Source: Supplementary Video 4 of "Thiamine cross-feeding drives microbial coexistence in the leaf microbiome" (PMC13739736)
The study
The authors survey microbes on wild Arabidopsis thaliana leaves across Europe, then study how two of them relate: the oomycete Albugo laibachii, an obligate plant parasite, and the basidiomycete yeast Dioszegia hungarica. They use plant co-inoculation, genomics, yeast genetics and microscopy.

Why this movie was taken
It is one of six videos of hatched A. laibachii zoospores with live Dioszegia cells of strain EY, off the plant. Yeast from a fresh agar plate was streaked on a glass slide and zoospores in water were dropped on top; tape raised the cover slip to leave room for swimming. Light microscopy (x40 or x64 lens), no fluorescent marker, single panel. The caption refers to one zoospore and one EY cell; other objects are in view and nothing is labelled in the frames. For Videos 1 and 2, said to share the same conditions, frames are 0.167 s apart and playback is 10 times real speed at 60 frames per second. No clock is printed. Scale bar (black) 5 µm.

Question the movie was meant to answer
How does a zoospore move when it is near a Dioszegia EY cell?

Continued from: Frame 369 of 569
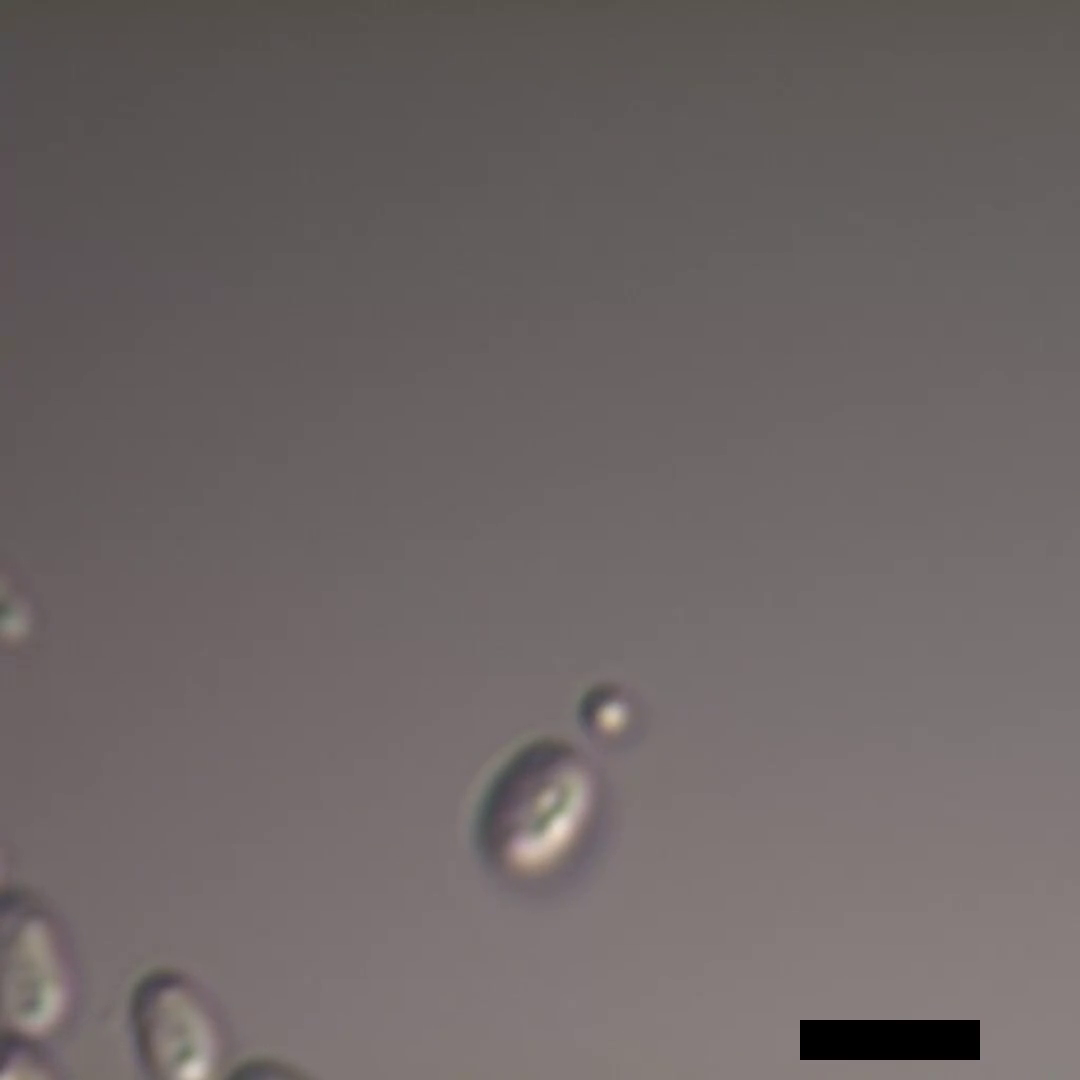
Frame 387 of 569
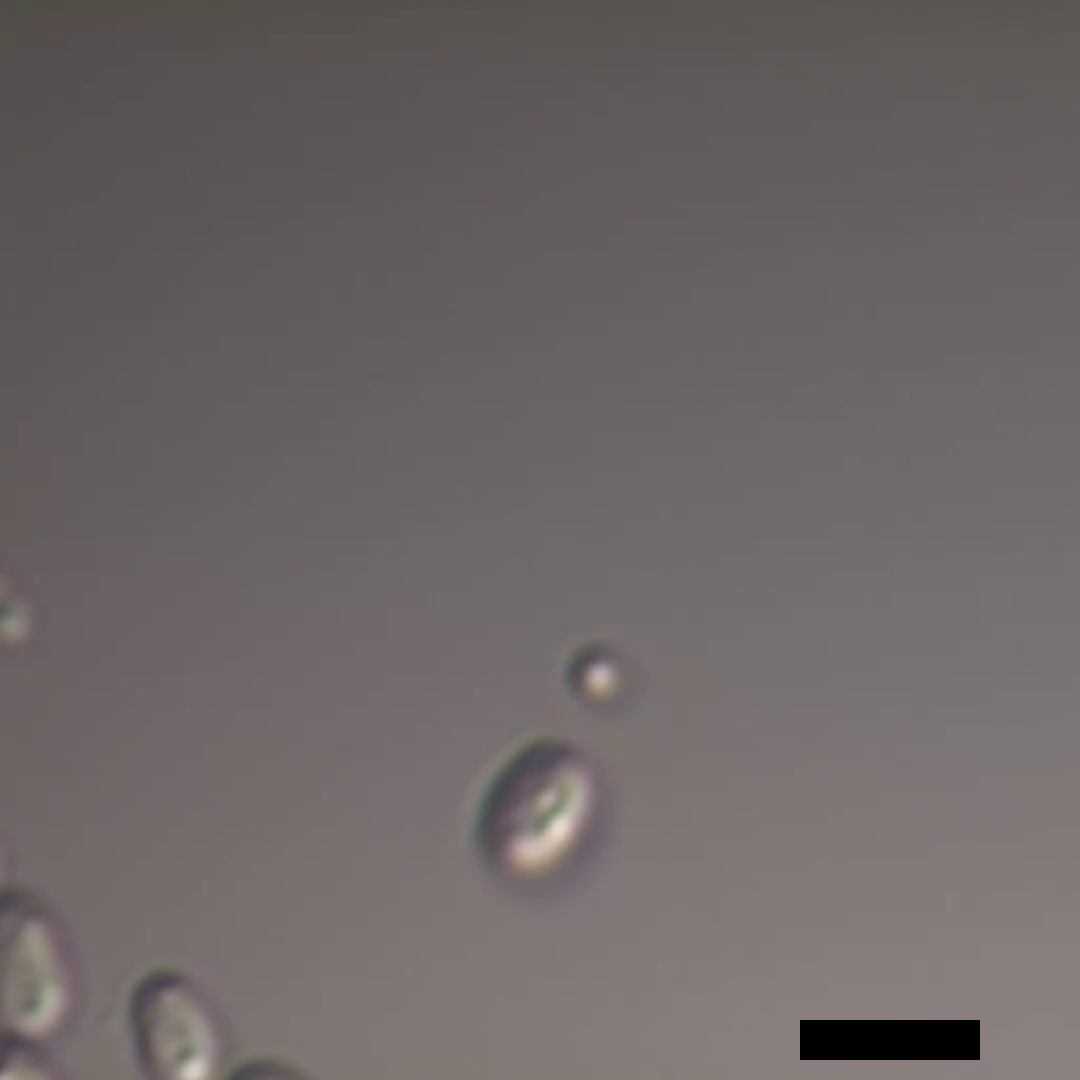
The presumed zoospore makes a third apparent contact with the yeast, then comes away again, so any hold at the yeast surface is weak and brief. It barely moves at first, then slides about 1 µm around the nearer pole until its outline meets the wall. It soon edges off, takes one quicker outward step of about 0.9 µm, and nearly stalls, leaving a gap of roughly 1.2 µm.

The body looks softer around the contact, so as in the first one it may be riding over or under the yeast's rounded end rather than pressing on its wall.

If timing matches Videos 1 and 2, the net 1.1 µm in 3 s is below the roughly 1.9 µm typical of thermal motion for a 1.5 µm sphere. Repeated touching and release fits random motion confined on one side by the yeast, perhaps with slight reversible stickiness. A flagellar push away is possible, but the stall afterwards shows no sustained escape. The yeast remains fixed and unchanged.

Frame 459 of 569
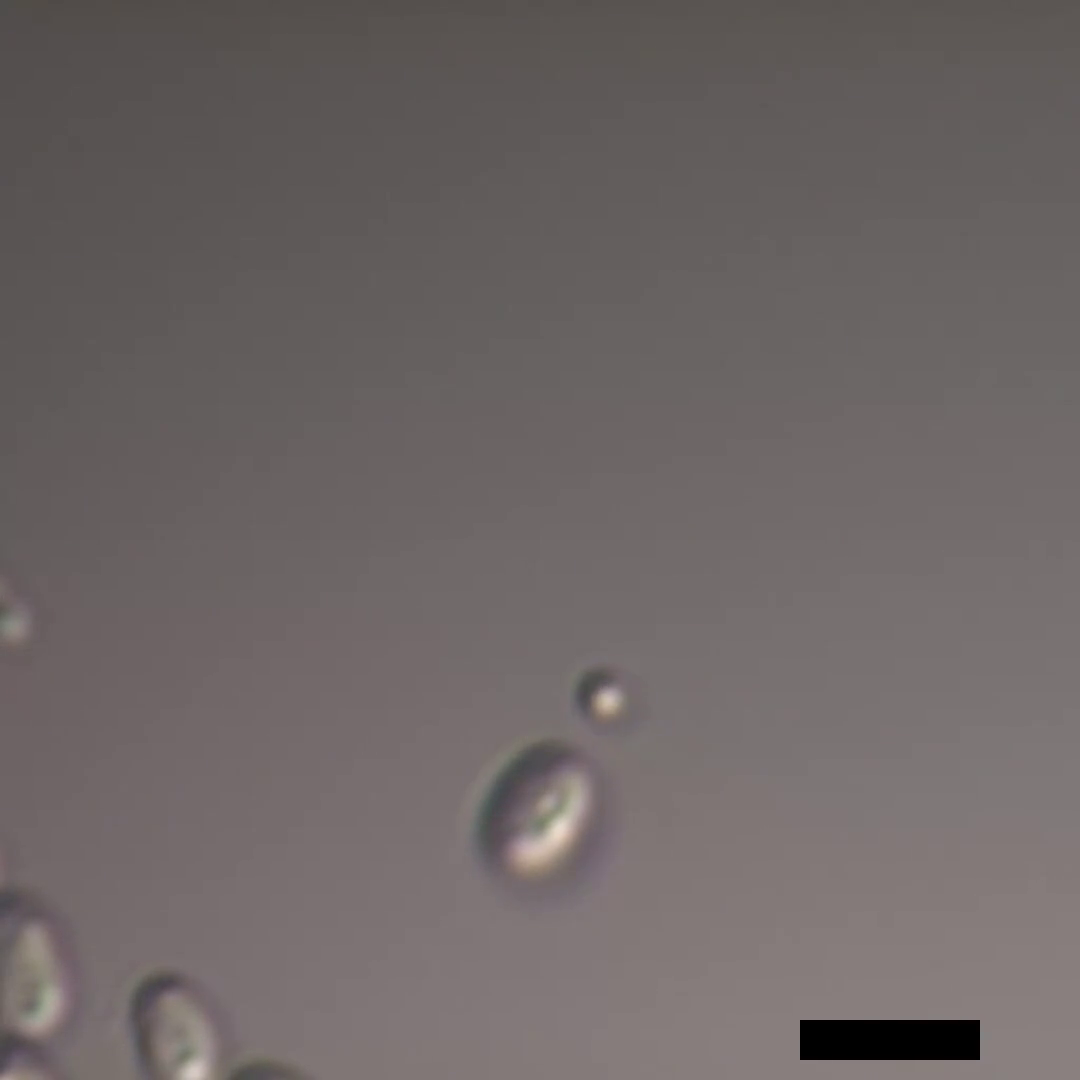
The presumed zoospore wanders away from the yeast and comes back for a fourth apparent contact, which lasts about 3 s if timing matches Videos 1 and 2, and ends in release. It moves nearly 2 µm outward and sideways, opening the gap to about 2.5 µm, then drifts back across the pole. An inward move of about 2 µm brings its outline onto the yeast's shoulder. It stays there apart from a lift of about half a micrometre midway, then separates by about 1 µm.

The body blurs strongly when its outline overlaps the shoulder most, then sharpens over the last second while still beside the wall. It has therefore probably ridden at a different height along the curved wall before returning to the yeast's level; the first part need not be firm contact, while the second could be a real touch.

Away from the yeast its steps, averaging about 1.2 µm every 2 s, are close to free thermal motion of a 1.5 µm sphere. Beside the wall it moves only about 0.7 µm in 3 s, where thermal motion would typically give nearly 2 µm. Weak retention or wall drag could explain that, as could chance. The return argues against lasting avoidance. The yeast is not displaced, and the body remains unattached.

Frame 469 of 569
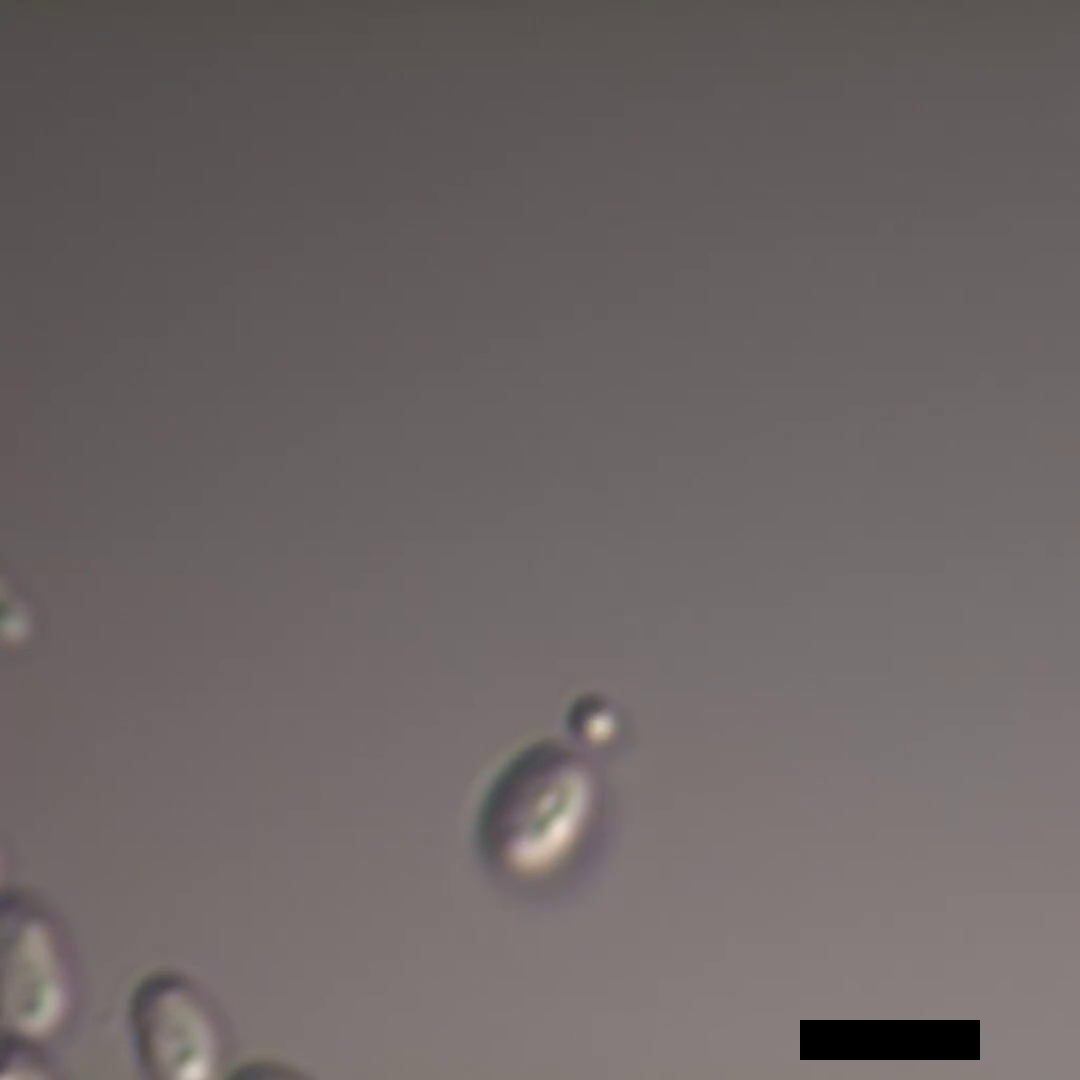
The presumed zoospore settles back against the yeast for a fifth apparent contact and has not yet released. It edges inward in small steps, slides about 0.5 µm along the nearer pole, then almost stalls as its outline meets the wall. A final shift of about 0.3 µm runs mostly along the shoulder, so it is not fixed in place.

The body stays crisp throughout, as in the second contact and unlike the three blurred ones. It is probably beside the wall at a similar height, making real touch more likely.

If timing matches Videos 1 and 2, the net 0.7 µm in 1.7 s is about half what thermal motion typically gives a free 1.5 µm sphere. Extra drag in the thin water film beside the wall, or weak stickiness, could explain the slowing, but so could chance. The slow approach needs no flagellar push and does not by itself show attraction. The yeast is not displaced or visibly altered.

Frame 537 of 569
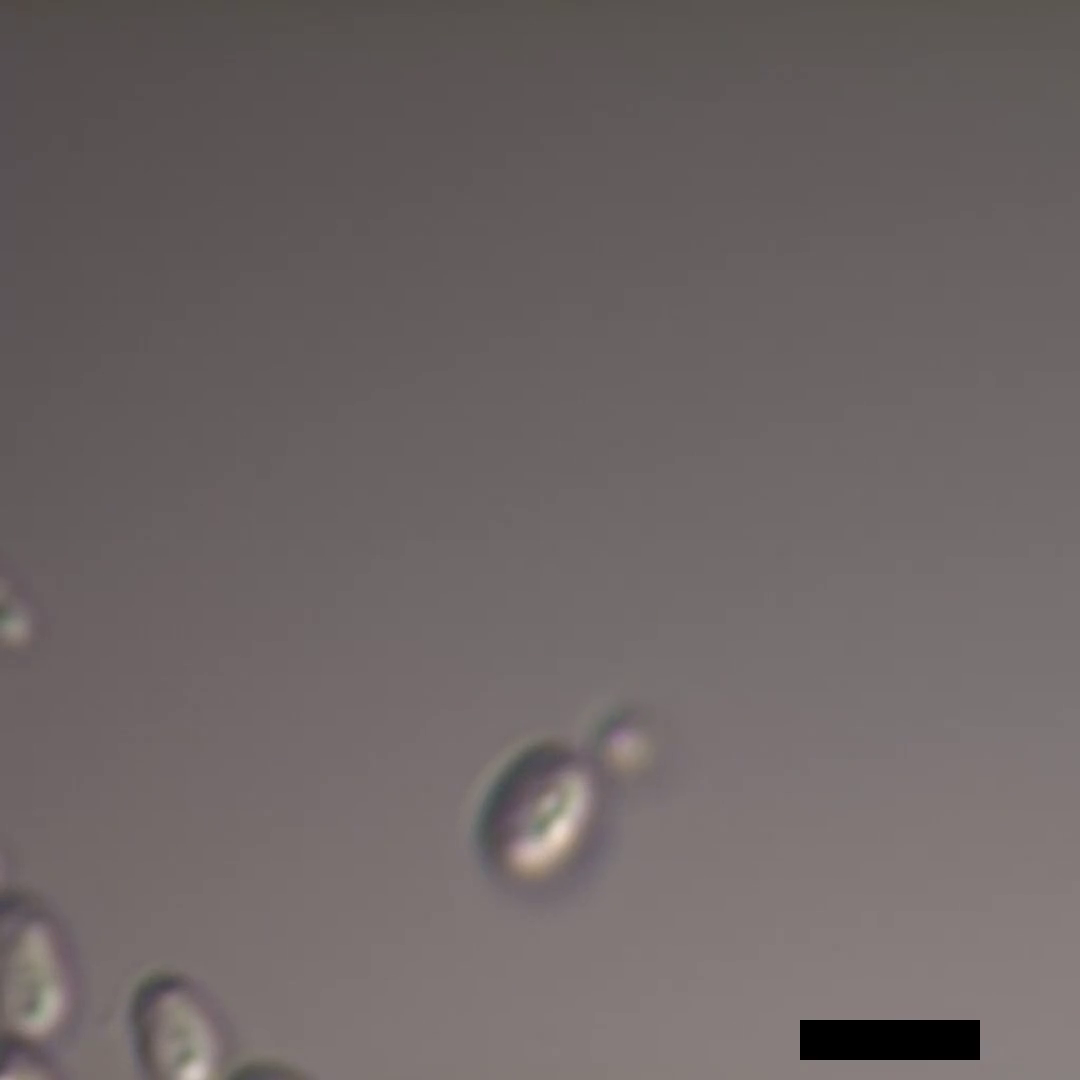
The presumed zoospore comes off the yeast, wanders nearby and returns for a sixth apparent contact, so the snug fifth one was not lasting adhesion. It first holds against the wall for about another second, then leaves abruptly, opening about 1.5 µm in roughly half a second. It moves outward and back, then steps outward again to a gap of about 2.5 µm, before its largest move, about 2.4 µm over 2 s, brings it back beside the yeast's shoulder.

The body is already blurred before that return, while still clear of the yeast. It has therefore moved to a different height, and firm contact with the wall is not shown this time.

If timing matches Videos 1 and 2, steps averaging about 1.4 µm every 1.9 s fit free thermal motion of a 1.5 µm sphere once it is off the wall. The quick departure fits release from a weak hold, but an ordinary run of thermal steps would look the same, and no sustained swimming follows. The net shift of only 1 µm in 11 s is low, so weak retention nearby stays possible. Prompt returns argue against lasting avoidance. The yeast stays fixed and unchanged.

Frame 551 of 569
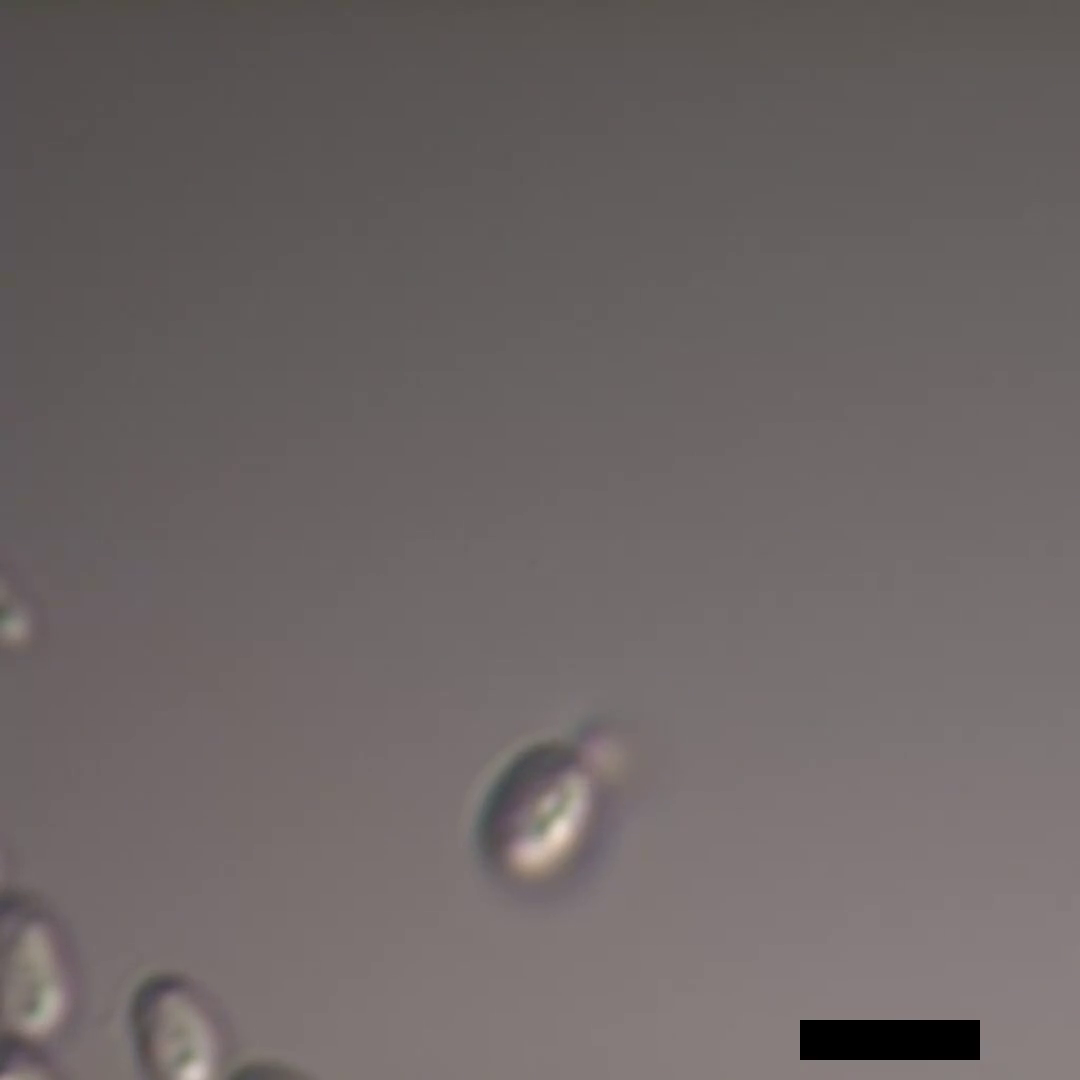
The presumed zoospore stays beside the yeast instead of separating, a stay of more than 2 s that comes close to the roughly 3 s of its second and fourth contacts. It first barely moves, then slips about 0.55 µm inward along the shoulder and shifts as far outward around the pole. Two smaller steps bring it back, so it ends about 0.6 µm from its start with its outline overlapping the wall.

The body becomes fainter and softer through the interval, so it is probably moving to a different height along the yeast's curved side, and tight adhesion is not shown.

If timing matches Videos 1 and 2, thermal motion would typically carry a free 1.5 µm sphere about 1.6 µm in 2.3 s, and most individual steps are also short. Drag near the wall or glass, or weak, reversible stickiness, therefore regains some support, although chance remains possible in so short a stretch. Nothing requires flagellar beating or indicates avoidance, and the yeast stays fixed and unchanged.

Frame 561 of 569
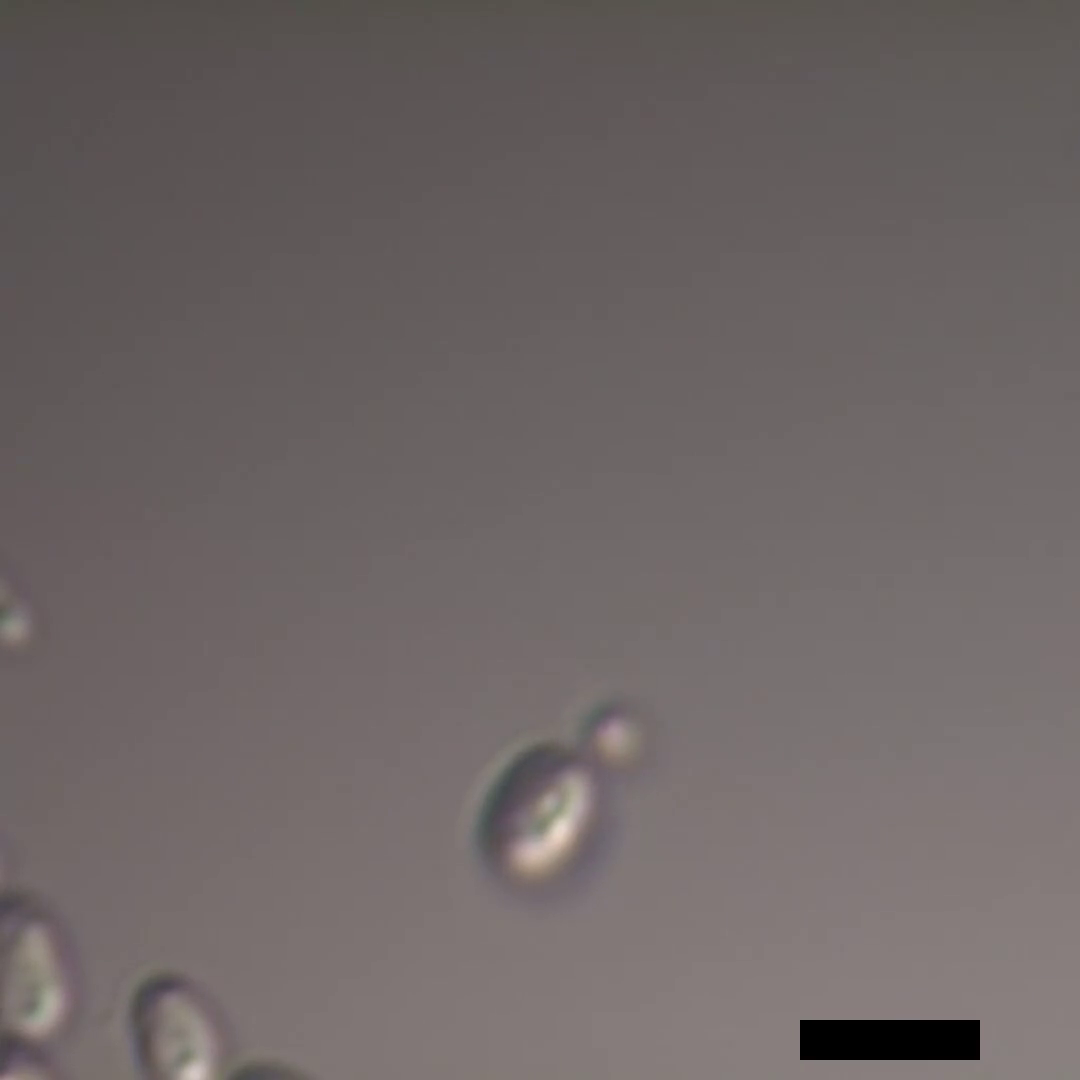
The presumed zoospore stays with the yeast, sliding along its wall rather than coming off, which makes this its longest stay, about 4 s if timing matches Videos 1 and 2. It first edges about 0.5 µm inward along the shoulder, then shifts 0.7 µm outward toward the pole. Three smaller steps of 0.3 to 0.4 µm carry it back along the wall, so it ends about 0.55 µm from its start, with its outline abutting the yeast's.

The body is faint while overlapping the shoulder but sharpens after the outward shift, so it has probably returned to a height nearer the yeast's midline, making side-by-side contact more likely.

Thermal motion would typically carry a free 1.5 µm sphere about 1.4 µm in this 1.7 s. Wall drag or weak stickiness that still allows sliding therefore gains modest support, though chance remains possible. Nothing shows firm adhesion, flagellar beating or encystment, and the yeast is neither pushed nor altered.

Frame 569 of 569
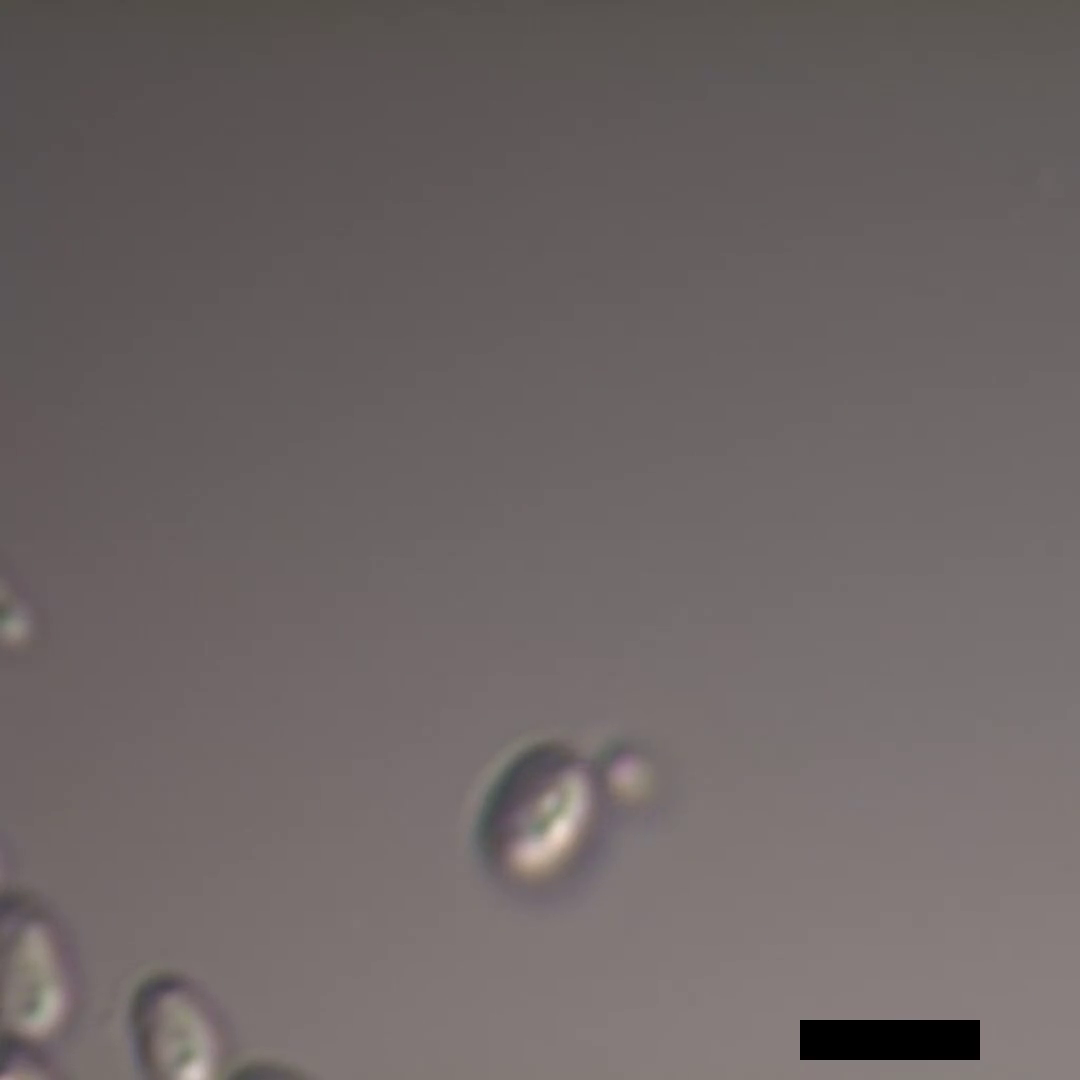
The presumed zoospore jitters around the yeast from its pole onto its flank, touching its outline or slightly overlapping it. It shifts about 1.2 µm in small steps of 0.1 to 0.35 µm whose directions change from one to the next, so it is not crawling steadily along the wall. If timing matches Videos 1 and 2, its stay beside the wall reaches about 5.5 s by the end of the movie.

The net shift is what thermal motion would give a free 1.5 µm sphere in 1.3 s, but the individual steps are shorter than expected. Drag beside the wall, or weak stickiness that permits sliding, fits this; directed flagellar beating is not needed.

Across the movie, successive steps are almost uncorrelated in direction and the body spreads as a random walk, at about 0.2 µm²/s against about 0.3 for a free sphere of this size. Its steps shrink further only when it is beside the yeast. It returns repeatedly without swimming vigorously, anchoring firmly or visibly encysting. Lasting avoidance is therefore unlikely, but without a no-yeast comparison or resolved flagella, the movie cannot show whether the yeast slowed a zoospore or the body was never motile.

